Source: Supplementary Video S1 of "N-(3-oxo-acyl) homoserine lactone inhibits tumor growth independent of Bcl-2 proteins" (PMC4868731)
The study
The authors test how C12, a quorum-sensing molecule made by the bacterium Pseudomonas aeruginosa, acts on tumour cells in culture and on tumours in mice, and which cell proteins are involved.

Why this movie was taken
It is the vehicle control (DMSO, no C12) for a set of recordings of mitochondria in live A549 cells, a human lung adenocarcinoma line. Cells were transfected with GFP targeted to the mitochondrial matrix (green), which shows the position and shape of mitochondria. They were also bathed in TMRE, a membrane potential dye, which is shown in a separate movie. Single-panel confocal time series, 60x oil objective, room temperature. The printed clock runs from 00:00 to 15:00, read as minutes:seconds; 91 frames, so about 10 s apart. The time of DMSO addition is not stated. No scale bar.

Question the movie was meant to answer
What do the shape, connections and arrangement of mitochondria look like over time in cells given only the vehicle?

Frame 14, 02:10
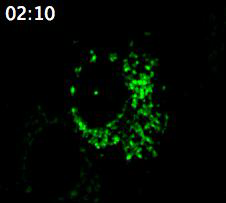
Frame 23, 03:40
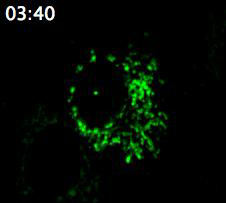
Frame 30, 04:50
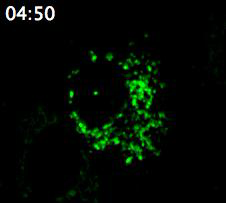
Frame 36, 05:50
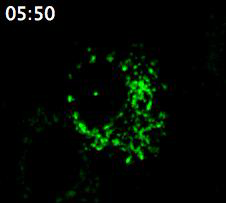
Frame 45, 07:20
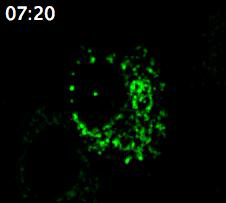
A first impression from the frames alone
Joining and breaking may pass from one cytoplasmic sector to another. Seen: the lower cytoplasm builds a branched strand system at about frames 19-36, which is granular by about frame 45. Beneath the nucleus, mitochondria instead become a nearly continuous row by frame 49, break up at frame 52 and realign by frame 66. The dense mass is most loop-like around frames 42-47. The notes describe local turnover but not a possible order between sectors. Known from other work: in HeLa cells, waves of actin assembly cycle through subsets of mitochondria, promoting division followed by recovery. Inference: a similar travelling cycle could keep neighbouring sectors out of phase. One cell and at most one cycle per sector make chance or tilt of the focal plane real alternatives.

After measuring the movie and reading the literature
Focus jump confounds apparent travelling mitochondrial break-up
Mitochondria in three parts of one cell shorten at different times, but the middle event coincides with a sudden change of image plane that affects all cells in view, so the film does not show that break-up travels through the cell.

Evidence against my own reading comes first. I first attributed the sequence mainly to a focus jump. Further measurement shows that only 1 of 3 sectors, the lower cytoplasm, shortens at the jump in both GFP and TMRE. The region beneath the nucleus shortens earlier, at frames 42-48, and the dense mass later, at 61-64. None of four regions in other cells has its largest shortening at frame 52. The decisive tests, z-stacks, focus lock, an actin marker and more vehicle cells with GFP, cannot be run here.

What is seen, in one cell: the lower sector lengthens from 9.4 to about 14 px by frames 14-36. The timings first described do not hold: lower is not granular by 45, and the row beneath is longest at 37-41, not 49.

The image-plane step is clear. At frame 52, 3 of 3 cells dim in both channels, GFP in the two other cells to less than half, while sharpness rises. It is the largest frame-to-frame change in both films. Cells do not normally change together within 10 s, so I infer an axial jump. It falls exactly where the lower sector breaks up. Before it, the lower sector shows no fall stronger than x0.73. I therefore regard this event as confounded, probably (0.8) caused by the new plane, although blurring alone does not reproduce it.

Is there an order? The three falls do run beneath, lower, mass, 7-9 frames apart, in both channels; surrogate series do this in 2-3% of runs. I found this after looking, the two channels share a cell and plane, and the middle event lies on the jump. Finer sectors are unstable, with rho from -0.84 to +0.09 and 1 of 6 trials below p=0.05. Lag correlation is negative (GFP p=0.70, TMRE p=0.57), but it detected only an injected 2.3-fold wave, not a 1.5-fold one, and it is poor at a single front crossing frame 52. Other cells: the neighbouring vehicle cell p=0.28; C12 cells p=0.58 and 0.0475 in GFP, 0.013 and 0.93 in TMRE, uncorrected and inconsistent between channels.

Causes remain untested: fission, actin and movement through the plane are not separated by a matrix marker in one section. The source reports whole-cell shape and potential only. The nearest paper I opened, PMC5056443, describes actin cycling with local fission in other cells and warns of apparent jumps in single planes. Nothing new is established. I put a travelling front at 0.08, and plane change with uncoordinated local change at 0.75.

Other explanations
1. Travelling actin-linked fission cycle. For: order beneath, lower, mass at 7-9 frames per step; published cycles take about 14 min with a step every 3.7 min. Against: the middle event lies on the plane step; finer sectors disagree; lag tests negative; no actin label. The lag test removes trends on each side of frame 52, so it would weaken a single front crossing it; injected waves were detected at 2.29-fold (0 of 300 surrogates as high) but not at 1.46-fold (p=0.197) or 1.19-fold. Likelihood 0.08.
2. Real local fission, fusion or contact without order. For: beneath falls at 42-48 before the step, mass at 61-64 after it, both channels. Against: single plane; frames show gradual rearrangement, not clear scission. This is part of the explanation kept; as the sole cause of all three falls, 0.12.
3. Bleaching or display gain. Against: one-frame step, sharpness rises, unequal loss between cells. Likelihood 0.02 for frame 52.
4. Response to vehicle. Fig S5A marks vehicle from about 5 min (frame 31) if its trace is this cell; lengthening began earlier. Likelihood 0.03.

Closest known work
PMC5056443 (passages opened): actin cycles through usually adjacent mitochondrial subsets with local fission then re-fusion in HeLa, COS-7 and primary keratinocytes; 14.0±0.8 min per cycle. Same: idea and time scale. Differs: actin labelled, z-projections used, not A549; it notes that apparent jumps in one plane were actin on mitochondria outside that plane. PMC11076292 (passages opened): FMNL1-dependent interphase actin wave. PMC3986258 and PMC10184899: abstracts only. Left as new: nothing demonstrated; at most an untested candidate in A549.

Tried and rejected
First six-sector lag test: GFP p=0.14 at lag -5, TMRE p=0.145 at lag -9, same sign but different lag; its blur controls were weak (p=0.37, 0.075), so it was replaced by a five-threshold version. In that six-sector series TMRE had no largest fall at 52 (its largest were at 8-30), GFP did. In-plane blur rejected as a full model. My earlier claim that the plane jump explains the break-up generally was rejected by a check and narrowed to the lower sector. Single-threshold lengths were noisy; hole count unreliable. S3 cell B and S4 cell A low p values not taken as repeats. Drift of about 3 px removed using the nuclear dot. No repeated frames: all differences above 2.

